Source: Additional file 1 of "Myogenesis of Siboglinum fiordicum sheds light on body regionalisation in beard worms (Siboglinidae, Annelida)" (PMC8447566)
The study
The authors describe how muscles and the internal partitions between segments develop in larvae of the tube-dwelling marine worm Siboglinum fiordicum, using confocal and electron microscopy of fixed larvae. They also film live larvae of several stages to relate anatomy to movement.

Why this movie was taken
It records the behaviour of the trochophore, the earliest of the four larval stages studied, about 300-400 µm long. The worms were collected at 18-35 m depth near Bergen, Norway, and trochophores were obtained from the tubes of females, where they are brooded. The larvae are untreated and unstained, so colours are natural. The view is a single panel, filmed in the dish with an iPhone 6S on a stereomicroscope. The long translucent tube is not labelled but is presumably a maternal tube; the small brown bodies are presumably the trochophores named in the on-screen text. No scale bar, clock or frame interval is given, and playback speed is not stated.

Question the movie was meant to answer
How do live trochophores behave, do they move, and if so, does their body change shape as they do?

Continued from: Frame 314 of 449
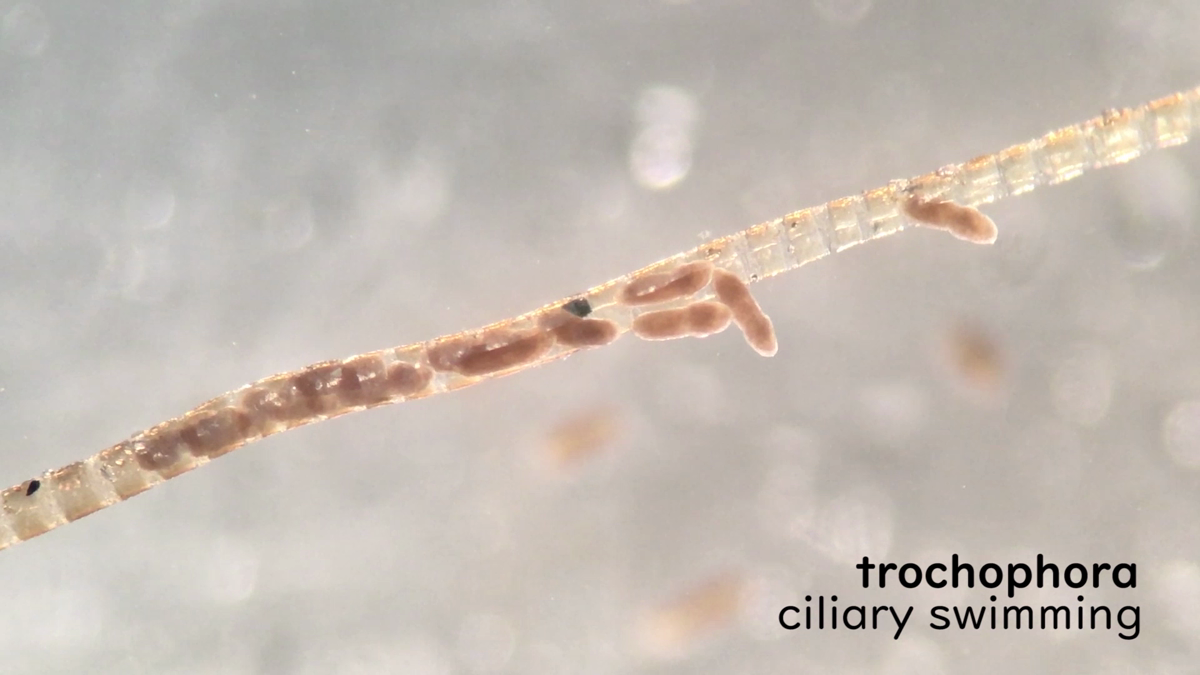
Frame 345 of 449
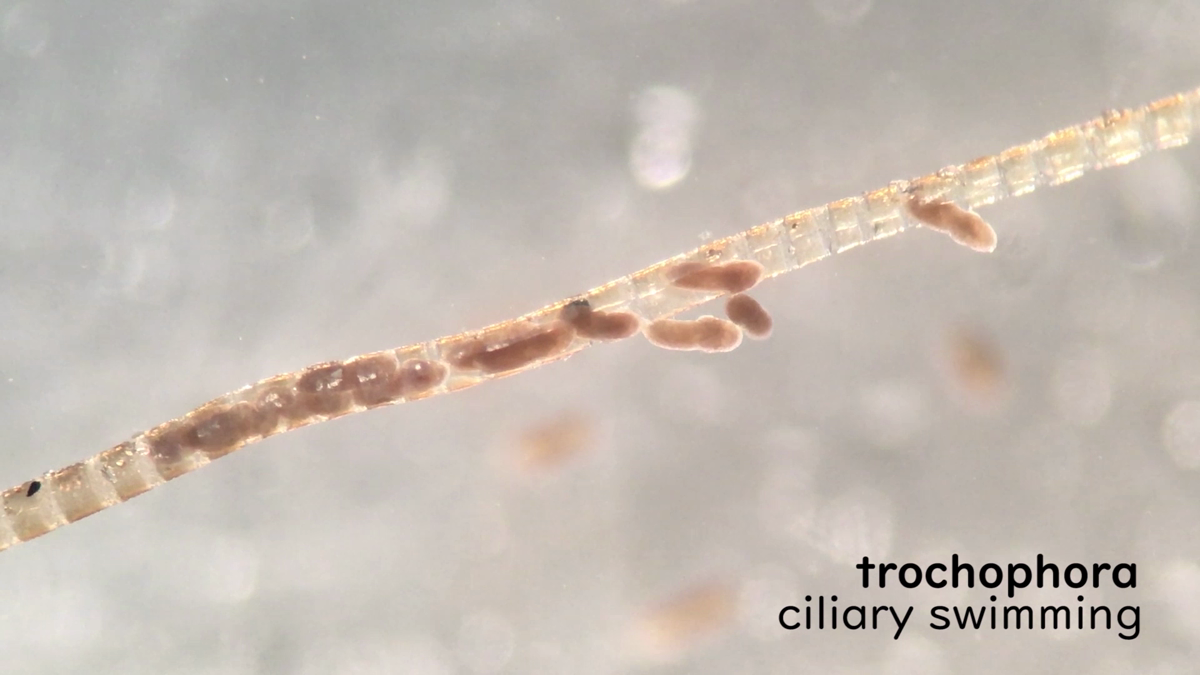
The crossing trochophore is probably pitching end-on, its most pronounced turn so far. Its visible length falls by nearly half while its width barely grows and its body darkens, as expected when light passes through more of a tilted body. A contraction that strong should thicken it noticeably, so tilt is the better reading, though some shortening cannot be excluded. Its inner end now lies clear of the tube. The turn accompanies the tube-side neighbour's advance past that end, so contact may have helped free it, alongside ciliary thrust.

That neighbour covers about half its length without bending, while the leader gains only about an eighth. A thin wall edge now separates them more clearly: the leader lies outside, and the neighbour's rear is still veiled by the wall while its front has come clear of the veil, so it is emerging too. The next larva's front follows the leader's side, strengthening the case for an opening near the dark spot.

The rest of the file creeps forward, the lone larva remains nearly stalled, and the nearer blurred larva continues backward.

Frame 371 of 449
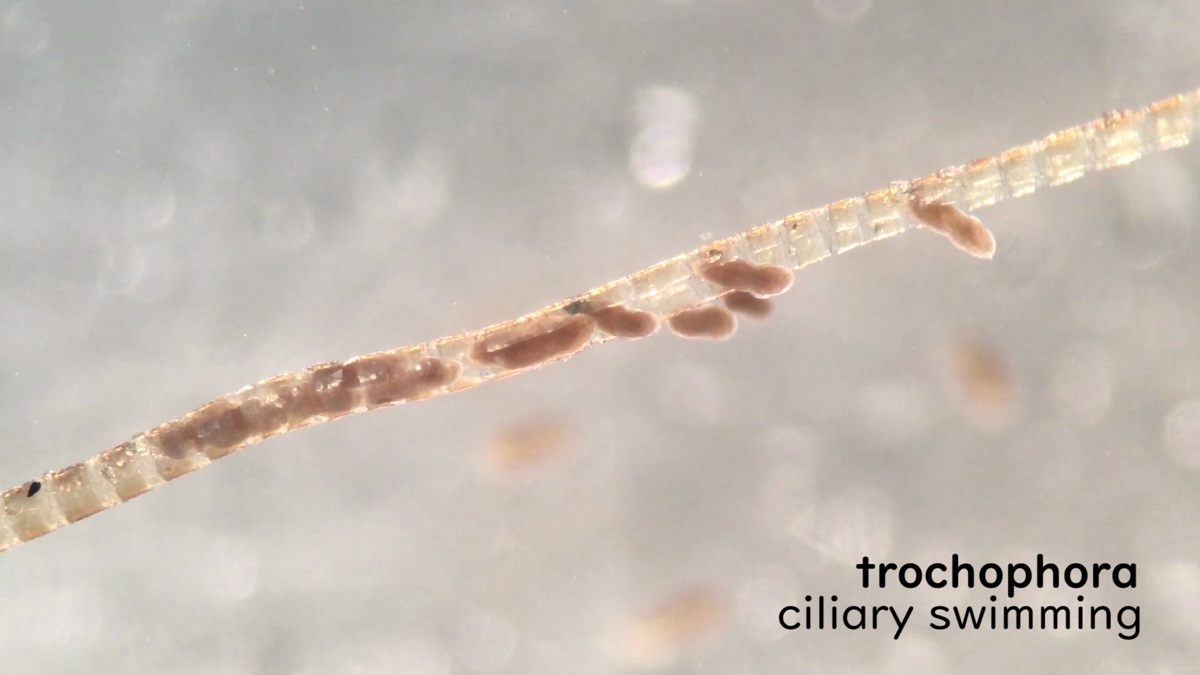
The leader now appears to pitch in depth, as the crossing larva did before it. Its rear closes toward a nearly stationary front, so its visible length falls steadily by about a third while it darkens without thickening. Tilt explains this better than contraction, which should widen the body, though some shortening remains possible. Uneven ciliary thrust could tip these larvae once the bore no longer aligns them; contact may help.

The tube-side neighbour glides about a third of its length and overlaps the crossing larva, which shifts back toward the tube. Its front now projects past the lower wall while its rear stays veiled, so it is passing out as the leader did. It also shows a waist, suggesting that this groove is shared larval anatomy.

The next larva has slid clear of the fixed dark spot, and those behind follow, with the rear of the file slowest. The lone larva only swings its front slightly outward, while the nearer blurred one continues backward, still against the drift of suspended specks.

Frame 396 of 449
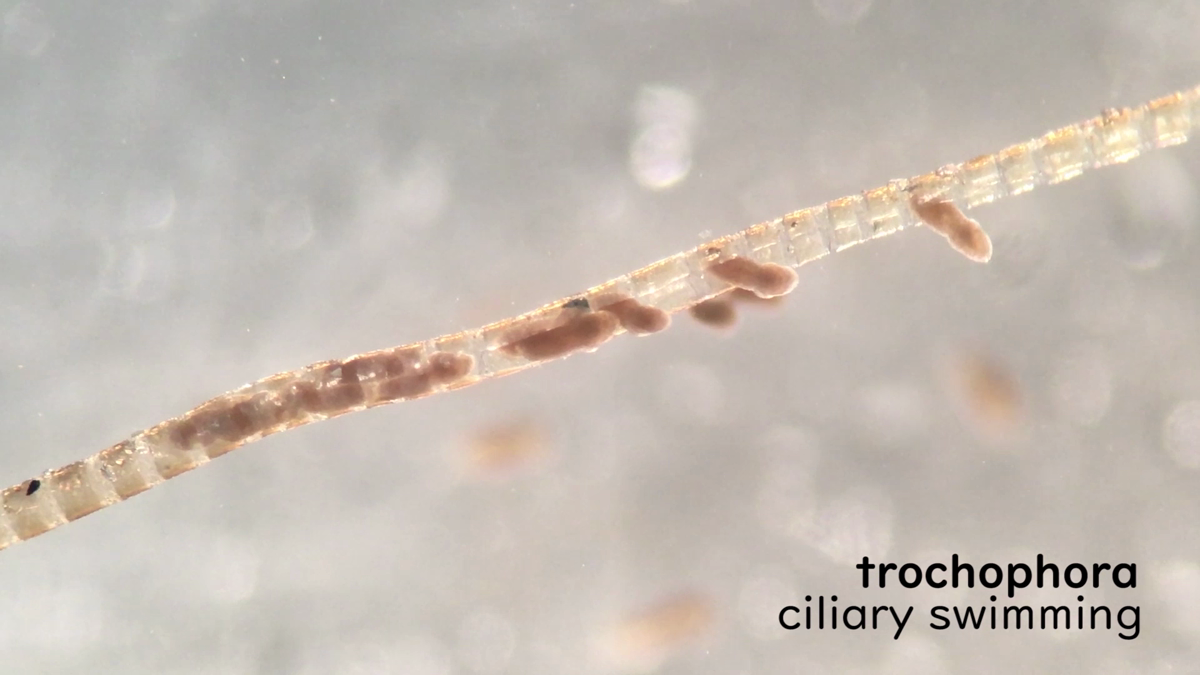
The leader is still pitching and is now steeply tilted toward end-on. Its visible length falls by about another third as its rear again closes on a nearly stationary front, leaving a short oval, while its body darkens without thickening. Contraction to this outline should have swelled it, so the tilt reading is stronger, with uneven ciliary thrust the probable cause.

Behind it, a larger, elongated brown mass, possibly two larvae side by side, glides about a fifth of its length along the tube and past the dark spot. The larva ahead advances less but swings its rear toward the upper wall, so it lies more obliquely, perhaps nudged by the mass overlapping it. The rear of the file now keeps nearly the pace of its front, so crowding no longer slows it visibly.

The tube-side neighbour almost stops, covering under a tenth of its length and largely hiding the crossing larva. The lone larva stays stalled, while the nearer blurred one continues backward, so activity still differs between individuals.

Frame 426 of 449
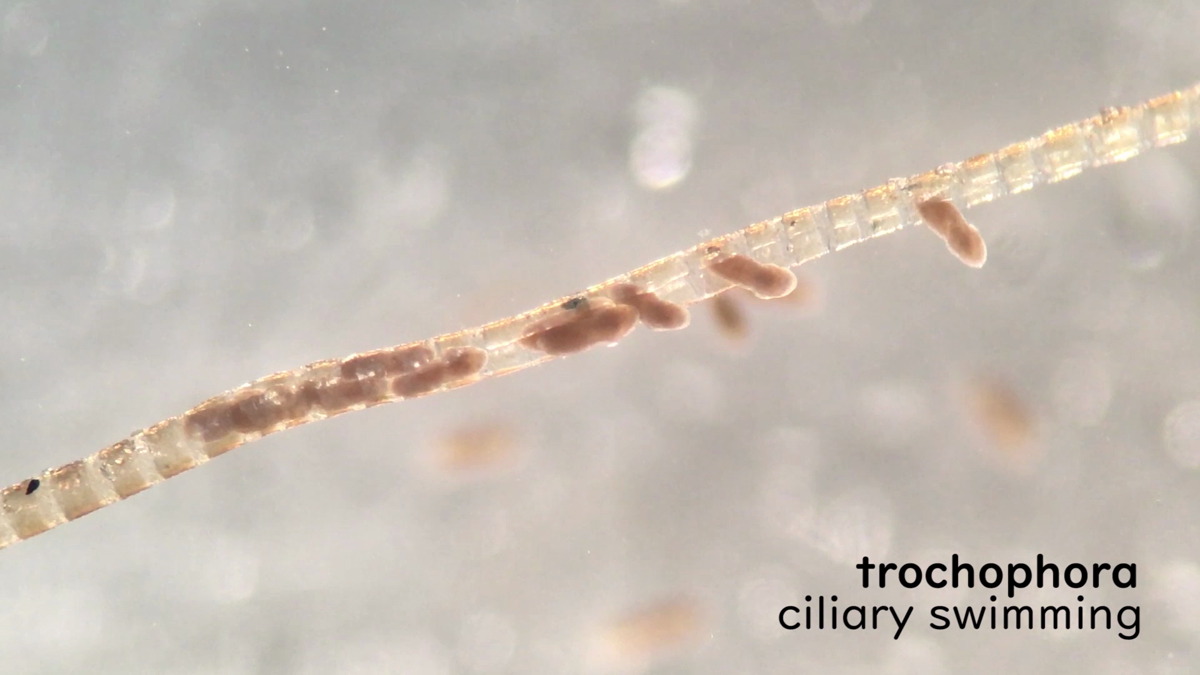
The two trochophores that tipped out of the tube's line are now probably swimming off in depth. The leader's short, dark outline has swung from lying roughly along the tube to pointing steeply away from it, as a rod would look after pitching close to end-on and tipping toward a new heading. Its edges soften, and the crossing larva beyond it fades to a blur, so both are leaving the tube's focal plane. This favours tilt over contraction, with uneven ciliary thrust the probable steering force.

Behind them, the elongated mass glides about a fifth of its length along the tube, and the larva ahead advances about a quarter of its own. That larva's pale rear lobe is set off by a narrow waist exactly where the wall's bright ridge crosses it, so this is probably the part still inside the tube rather than a second body groove. The whole rear file keeps creeping forward. The tube-side neighbour stays put, the lone larva only pivots slightly steeper, and the nearer blurred larva still travels backward.

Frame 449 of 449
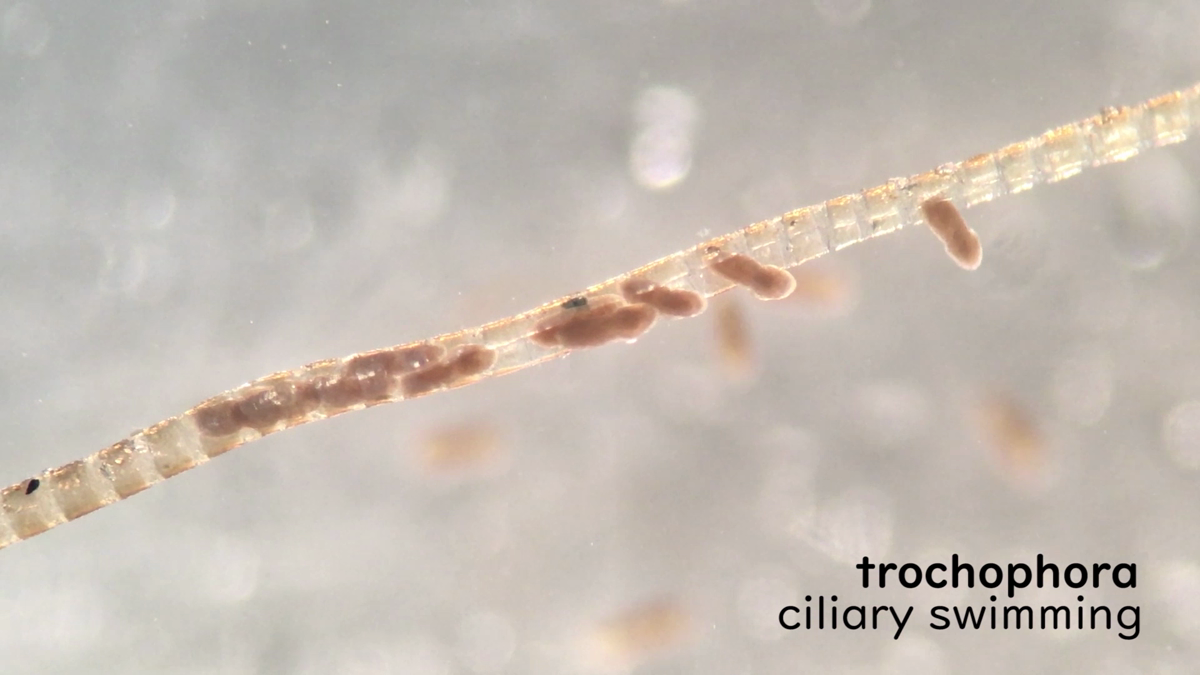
The leader is probably levelling out again as it swims away in depth. Its visible length grows steadily by about a third along its new, steep heading, while its body turns paler and blurrier. Defocus adds some of that length and pallor, but recovery without an obvious change in thickness fits a rod tipping end-on and back better than contraction and relaxation. The crossing larva, also blurred, moves off on a different heading along the tube, so each probably steers by its own ciliary thrust.

On the tube, the elongated mass glides about a sixth of its length, and the larva ahead keeps pace while swinging less obliquely to the bore, its rear lobe still behind the wall's ridge. The rear file creeps forward, the tube-side neighbour stays put, and the lone larva only pivots slightly.

Overall, these trochophores travel and turn at individual rates without convincing bending or shortening, and some do so against the slow drift of specks in the water. That supports ciliary swimming, although the cilia themselves are never resolved and small muscular movements cannot be excluded.

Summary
Siboglinid trochophores are brooded in the maternal tube and, in related larvae, swim with bands of beating cilia. Here, rod-shaped, probably yolk-rich larvae travelled slowly and individually. Only frame numbers are available, so speeds are unknown.

Between frames 91 and 207 the lone larva glided nearly two body lengths along the tube, while the crowded file advanced more slowly. By frame 207 its front half lay outside the wall, and there it nearly stopped until about frame 261 while the file spread out, its leader fastest. By frame 290 the lone larva had turned out of the tube's line, and others followed near the dark spot. Several had one end veiled by the wall while the other covered its edge, so they were probably passing through openings whose rims are not fully resolved. The crossing larva (frame 345) and then the leader (frames 371–396) shortened in view and darkened, probably pitching steeply. By frame 449 both had left the focal plane and the file's rear had moved about two body lengths. Larvae outside the tube took other headings throughout.

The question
The movie answers largely. The trochophores clearly move: they glide, stall, pivot and leave the tube at individual rates (compare frames 91, 207, 261, 371 and 449). Suspended specks reveal a weak current toward the end the brood heads for, so flow may help the larvae in the tube. The blurred larvae outside travel against it, the nearer by nearly three body lengths, with its long axis turning by about 50 degrees and its path turning with it. That is active, steered swimming.

Travel shows no convincing cycles of bending or shortening, which fits the caption's ciliary swimming. The cilia themselves are never resolved. Apparent shortening at frames 345–396 looks like tilt, because the bodies darken without thickening and the leader lengthens again by frame 449. Slight curvature and small contractions cannot be excluded.

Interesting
1. Larvae in the tube all progress toward the same end, while blurred larvae outside travel roughly the opposite way. The specks drift toward the brood's end at roughly half the file's pace or less, and much slower than the lone larva, so outside drift alone does not account for the brood's motion; flow inside the bore is unknown. Light or chemical guidance, or aligned body axes in a narrow bore, could also contribute. Reversing the light, turning the tube and tracing flow inside it would separate these.

2. Several larvae carry a shoulder or shallow waist toward the leading end, already present outside the tube at frame 91 and clear at frames 290–371. It moves with the body and keeps its place, so I am fairly confident it is anatomical, perhaps a groove near a ciliary band. Notches where the wall's ridge crosses a body, as in the last larva to emerge at frames 426–449, are probably optical. Staining cilia and muscle would test this.

3. The lone larva nearly stops around frames 207–261 while half out of the wall, resumes by frame 290, then stalls again. Gripping by the wall fits the place of the first halt, but controlled ciliary arrest, known in Platynereis larvae (PMC5531833), remains possible; I have low confidence in either. High-speed imaging of cilia in free and confined larvae would distinguish them.

